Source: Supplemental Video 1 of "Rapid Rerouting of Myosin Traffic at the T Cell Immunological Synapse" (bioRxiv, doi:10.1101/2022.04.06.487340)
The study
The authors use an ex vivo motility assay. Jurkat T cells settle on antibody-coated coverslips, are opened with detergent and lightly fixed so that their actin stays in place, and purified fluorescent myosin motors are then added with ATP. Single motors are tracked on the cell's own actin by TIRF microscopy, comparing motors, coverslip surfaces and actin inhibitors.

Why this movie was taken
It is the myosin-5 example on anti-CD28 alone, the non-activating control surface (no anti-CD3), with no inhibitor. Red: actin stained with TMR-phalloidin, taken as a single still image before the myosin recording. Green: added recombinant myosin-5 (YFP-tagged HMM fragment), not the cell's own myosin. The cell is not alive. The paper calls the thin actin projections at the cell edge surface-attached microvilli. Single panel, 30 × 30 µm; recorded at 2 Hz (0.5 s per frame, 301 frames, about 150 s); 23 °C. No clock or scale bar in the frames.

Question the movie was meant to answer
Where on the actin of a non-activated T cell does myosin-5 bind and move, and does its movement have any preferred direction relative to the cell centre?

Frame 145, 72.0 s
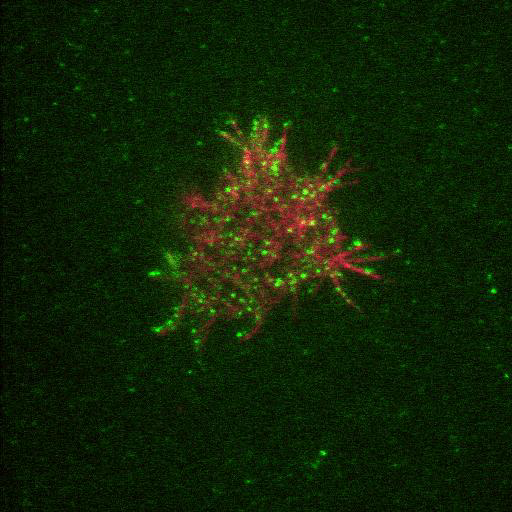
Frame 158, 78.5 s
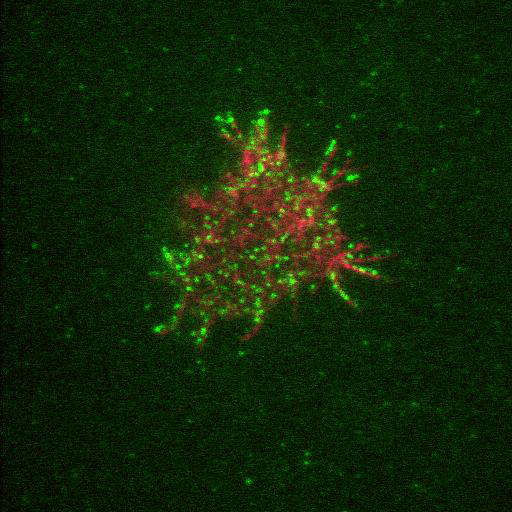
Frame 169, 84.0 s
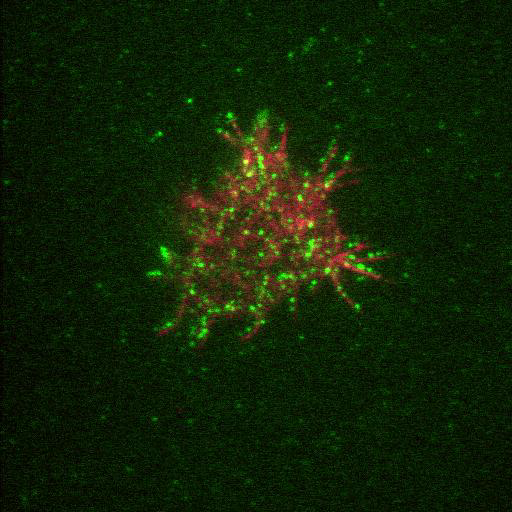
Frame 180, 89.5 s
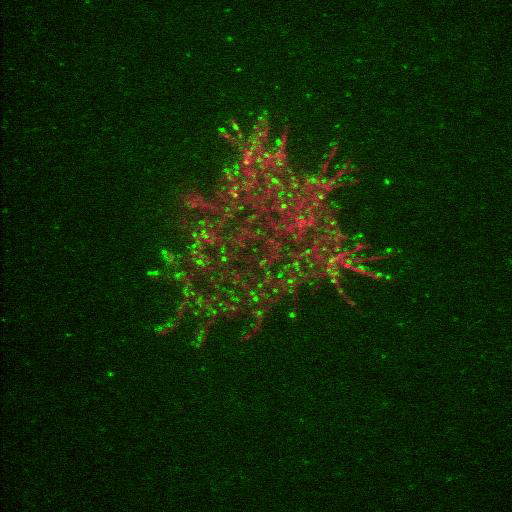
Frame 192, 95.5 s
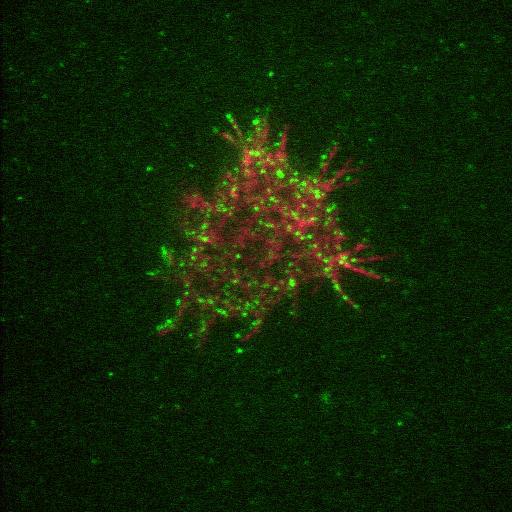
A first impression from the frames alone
Many motors appear along a shaft almost at once, as if loading is cooperative or the bundle becomes visible in bursts. Seen: shafts with sparse separate puncta become near-continuous bright streaks within about 0.5 to 1 s, then thin or break into separate puncta. Walking at about 0.2 µm/s covers only about 0.1 µm per frame, so transport cannot fill a shaft this fast. Inference: options are chance landings, aggregates, cooperative binding on a bundle, a brief diffusive weakly bound state, or a free microvillus flexing toward the glass into the evanescent field. The actin is a single still image, so flexing would not be seen in phalloidin. This is the most unexplained behaviour in the recording, because independent landing predicts gradual filling.

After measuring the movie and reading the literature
Sudden motor streaks fit chance landings
On 13 thin actin projections of one dead, opened T cell, added myosin-5 motors sometimes fill much of a projection within half a second, but this happens about as often as expected if motors land independently, so the movie gives no clear sign of cooperation or of projections flexing into view.

Myosin-5 added to the actin of a dead, opened T cell walks outward along thin edge projections. The first reader saw projections go from a few dots to a nearly solid bar within a second and suspected cooperative loading or projections coming into view in bursts. Direct tests of either cause, imaging actin simultaneously or titrating motor and ATP, cannot be done with this movie. What can be tested is whether fills exceed chance.

Some fills are real. Across 13 projections straightened into kymographs, the clearest are frames 112, 157 and 170, where covered length rose from 18 to 61%, 27 to 81% and 52 to 96% in one frame. Of the five events the reader named, two are that fast. The headline case at 78.5 s is a 1.4 SD rise with motors already present.

Walking is too slow to fill a shaft, as the reader argued, but motors land from solution anywhere along it. Parts of a shaft too far apart to share a blurred spot hardly brightened together (r about 0.02), and joint jumps numbered 55 against 49 expected. Ten of 12 shafts show no significant effect; two (F1, B1) are nominally positive, not after correction. An independent-landing model gives 7 sudden fills where 6 were seen in the six fitted shafts, and 27 where 23 were seen in seven shafts not used to set motor properties. Planted bursts of ten motors stand out; bursts of five would escape. The clearest fills equal three or four ordinary spots, merged by clipped brightness.

Flexing would brighten resident motors in proportion. Instead dim stretches gained most of the light, and sideways shift was at most 0.16 pixel. Ten myosin-6 microvilli and three in the activated-surface movie also show no excess.

Some measurements went against the simple model. Loading in the fitted shafts varies more over about 10 s than predicted, marginally so after detrending, and not in the other seven. The model over-predicts nearly full coverage in the held-out set (26 against 52), and resident spots gain less at jumps than it predicts. None of these indicates excess sudden filling.

The paper pools landings over time (Figs 2, 4, 5, S1). Cooperative binding is known for myosin-2 HMM at very low ATP and muscle S1 on regulated filaments, unlike 2 mM ATP here. Conclusion, for these 13 projections: ordinary chance loading is the best-supported inference; interest is low.

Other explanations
1. Flexing into the evanescent field (about 3% as general cause). It predicts resident motors brightening in proportion, perhaps with a sideways shift. Nine shafts: at largest jumps already-bright pixels changed by -3.5 to +21 counts, dim pixels gained 20-35; lateral centroid shift at most 0.16 px, width change at most 0.1 px. Small shifts in U3, B3 and A1 (0.13-0.16 px) reach about 2 standard errors. Against a full dismissal: the decisive test, simultaneous actin imaging, cannot be run, F1 and B1 are nominally correlated, and rare flexing of one shaft is not excluded.

2. Cooperative loading (about 5%). Predicts excess joint jumps, or neighbour correlation above spot blur: 55 against 49.4, 0.143 against 0.139. About 4 bursts of 5 motors per shaft in 150 s would escape. Titration untested.

3. Aggregates (about 4% as main cause). Bright spots exist (99th percentile on glass 4.3 times median) and one parks on F2, frames 91-118. A compact aggregate gives a point, not a bar. Bleaching steps untested.

4. Weakly bound, fast diffusing motors smeared within a frame (about 3%). Faint smooth streaks such as F2 frame 156 look compatible; 2 Hz cannot test it. One smeared motor would not supply the 3-4 spots of light in the large fills.

5. Global flicker: not supported, between-shaft correlation 0.001.

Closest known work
Nearest opened: PMC3777900. Myosin-5a HMM walks singly on fascin and alpha-actinin actin rafts at about 400-430 nm/s, runs about 1.0-1.3 µm. Same: myosin-5 HMM on bundles. Differs: reconstituted; no burst loading in the passages read.

PMC5071871 (opened): myosin-2 HMM-GFP binds filaments cooperatively at 0.1-1 µM ATP; at higher ATP no binding detected. Same: HMM coating filaments. Differs: myosin-2 and very low ATP; 2 mM here.

PMC4303648 (opened): single myosin S1 binds in clusters (about 11 per activated region) on troponin-tropomyosin filaments, favoured by calcium, more myosin, less ATP. Same: local multi-motor binding seen directly. Differs: regulated muscle filaments, local clusters.

PMC4377546 (not opened, listed): myosin-5/6 scaffolds on a keratocyte network.

Left as new: nothing established. No paper on burst loading of myosin-5 on microvilli appeared in the searches made.

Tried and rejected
- First joint-jump test with touching segments: 40 against 17.5 upward, 27 against 16.4 downward. Rejected as evidence: neighbouring segments share the spot blur (r 0.17), which circular shifts destroy. With non-touching segments the excess is gone.
- First simulation run passed parameters in the wrong order and gave empty shafts; redone in checks.
- Variants B and C gave more one-frame fills (14-15) than seen; B misfits overall variance.
- F1 (short, fuzzy) was left out of the first fit; added back in the held-out set, which still agreed (7 shafts: 23 against 27.1; 4-shaft subset F1, A1, A3, B3: 18 against 13.8, p 0.15).
- Drift and global flicker checked.

